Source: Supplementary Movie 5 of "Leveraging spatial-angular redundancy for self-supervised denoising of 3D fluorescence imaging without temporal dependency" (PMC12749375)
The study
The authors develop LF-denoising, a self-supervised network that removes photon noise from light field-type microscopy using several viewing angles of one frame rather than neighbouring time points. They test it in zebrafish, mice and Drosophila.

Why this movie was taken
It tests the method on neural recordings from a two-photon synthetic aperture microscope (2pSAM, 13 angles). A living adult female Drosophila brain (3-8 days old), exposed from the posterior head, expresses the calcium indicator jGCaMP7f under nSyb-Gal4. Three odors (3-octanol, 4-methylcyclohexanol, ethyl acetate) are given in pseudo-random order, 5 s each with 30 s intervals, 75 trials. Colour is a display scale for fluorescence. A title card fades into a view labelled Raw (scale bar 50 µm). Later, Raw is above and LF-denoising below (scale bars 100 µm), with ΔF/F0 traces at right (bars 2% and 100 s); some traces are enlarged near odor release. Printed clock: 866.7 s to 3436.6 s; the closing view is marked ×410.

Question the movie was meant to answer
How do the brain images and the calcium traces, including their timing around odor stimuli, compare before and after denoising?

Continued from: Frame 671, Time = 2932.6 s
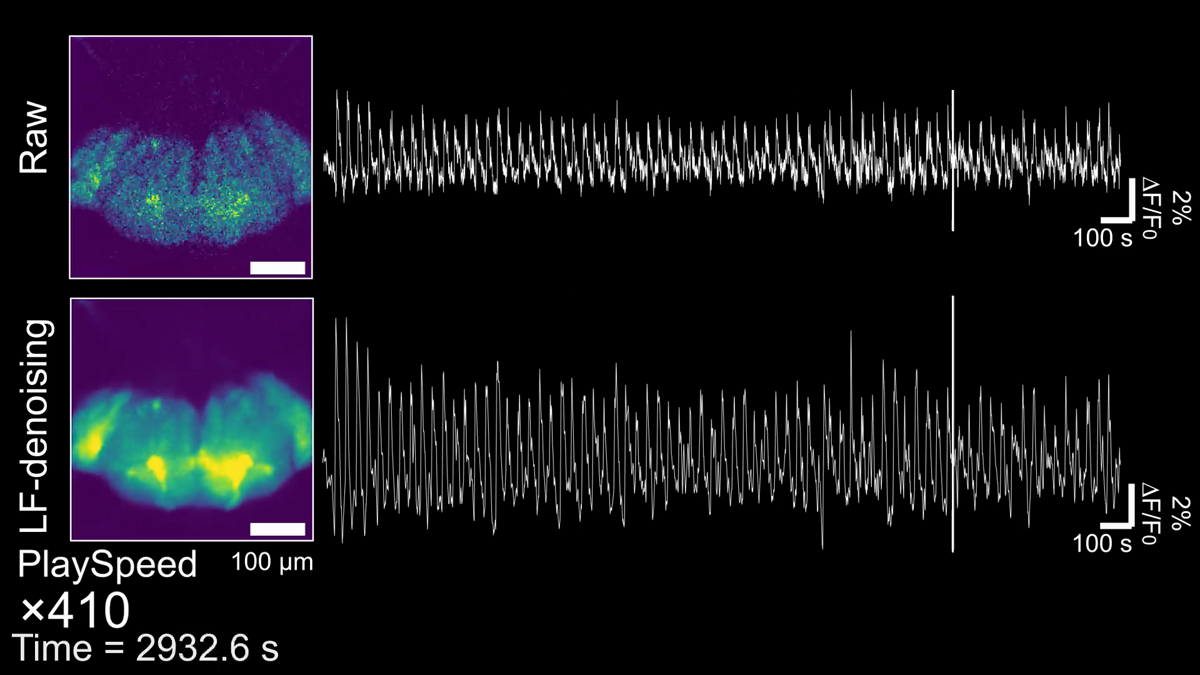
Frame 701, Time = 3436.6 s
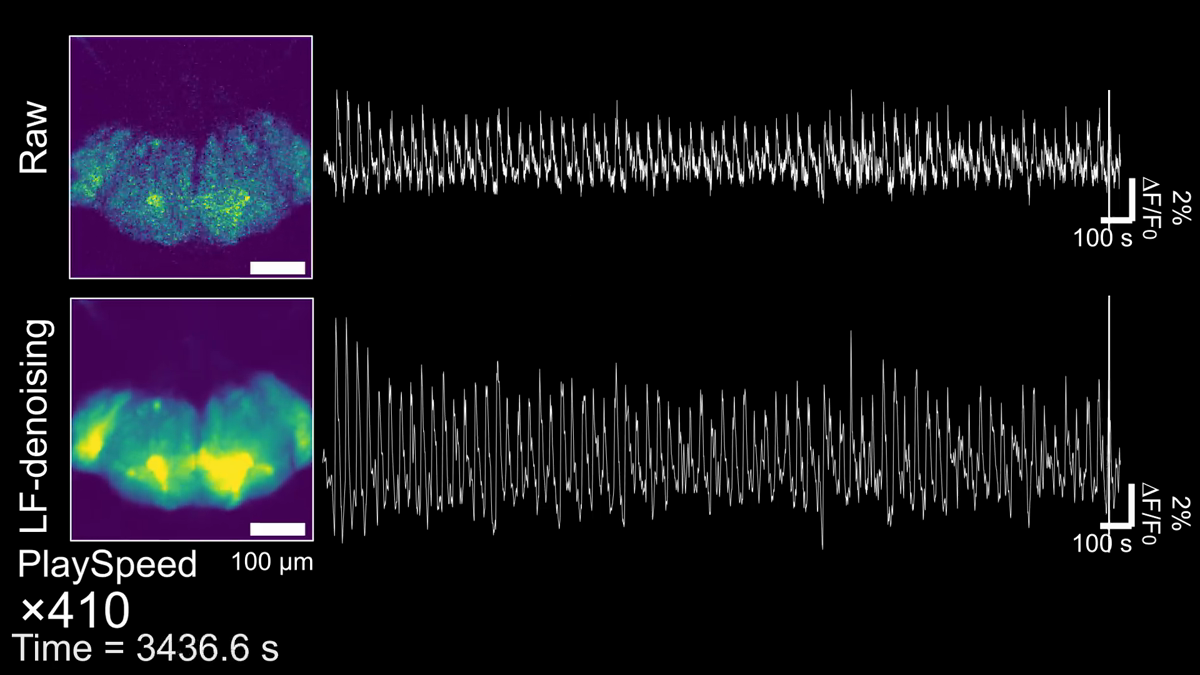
The population keeps responding to almost the end of the session, but less evenly than before. Over these 504 s calcium completes roughly 14 cycles at about 35 s. Several denoised swings just after 2932.6 s are small and ragged, larger peaks return near 3160 s with a deep trough between them, and the last few responses grow again. The whole trace lasts about 2600 s, close to the 2625 s expected for 75 trials, which strengthens odor delivery as the trigger. Late recovery shows that the neurons can still be driven strongly. Shifting arousal, reversible adaptation or the odor order could explain the uneven heights, and no odor labels separate them.

At 3436.6 s the larger medial body and its midline band look broader than at 2932.6 s, but the whole brain has brightened, by about 5%, optic lobes and notch side included. Near the top of the display scale so small a rise enlarges the bright area, so the broadening need not mean local calcium. The rise continues the earlier brain-wide drift, while the ΔF/F0 traces show no matching climb, so a slow optical, expression or baseline change fits better than odor responses. No new region lights up.

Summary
In the fly brain, odor-driven firing admits calcium, which jGCaMP7f reports throughout nearly all neurons. From other work, the signal passes from antennal lobe to mushroom body and lateral horn, and adaptation and inhibition shape it. From 866.7 to 3436.6 s, population calcium rose about every 35 s, matching the odor schedule. The first four or so denoised swings reached about 10%, then fell to near 6%. Responses softened mid-session and became uneven after about 2500 s, but a peak near 2600 s almost matched the first ones, so the neurons could still respond strongly.

In one enlarged trial (1612.7 to 1618.9 s, then replayed twice), raw calcium peaked about 0.9 s after odor start, decayed during the odor and jumped just after it ended, suggesting onset and offset firing. The maps locate the response broadly: the half of the central brain holding the paired medial bodies brightened by about 10% in raw, while optic lobes and the notch side hardly changed. The same half brightened once per cycle through the earlier part of the session. It is probably dorsal brain with olfactory neuropils, since odors drive mushroom body, lateral horn and superior neuropils in other recordings [PMC6395010], but no cell type is identified.

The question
The movie answers partly. At 866.7 and 1612.7 s, LF-denoising reveals compact neuropils and brain edges that raw shows only as clustered specks. Both maps brighten in the same part of the brain. Both full traces (3436.6 s) share rhythm and major peaks, but denoised swings are larger, up to about twice.

In the enlarged trial, LF-denoising stays near baseline at odor start and peaks with raw, whereas DeepCAD-RT rises early. However, its first post-onset sample is well above raw, its displayed map brightens more gradually than the raw map, and some overview rises at 1612.7 s start earlier and look smoother. The overview time cursor trails the maps by about 5 to 12 s, so it cannot be used to judge timing. One marked, apparently normalised trial, with noisy raw as the reference, cannot establish timing generally.

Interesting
1. Responses drop over the first few trials, then large ones return late. This could be reversible adaptation, arousal or odor order. The drop is clear in both traces, but its cause is uncertain. Sorting trials by odor while tracking walking, and adding air-only trials, would separate these.

2. Responses take different shapes: single peaks, double peaks about 5 s apart, and plateaus of up to roughly 9 s. These may reflect odor-specific onset, offset and sustained firing; on, off and prolonged calcium responses occur in fly olfactory neurons [PMC5960692]. I am fairly sure of the shapes, unsure of the cause. Odor-aligned averages, measured odor concentration and silencing of GABAergic local neurons would test it.

3. The whole brain brightens by roughly 35 to 40% over the session on the display scale, in raw and denoised maps alike, with one step of about 12 to 15% between 2731 and 2765 s. Optic lobes and central brain rise by similar fractions, and the ΔF/F0 traces show no step, so changed excitation, focus or display scaling is likelier than calcium. The broader medial body at the end mostly reflects this rise reaching the top of the scale. I am sure of the brightening, unsure of its source. Logged laser power and a co-expressed calcium-insensitive red protein would test it.

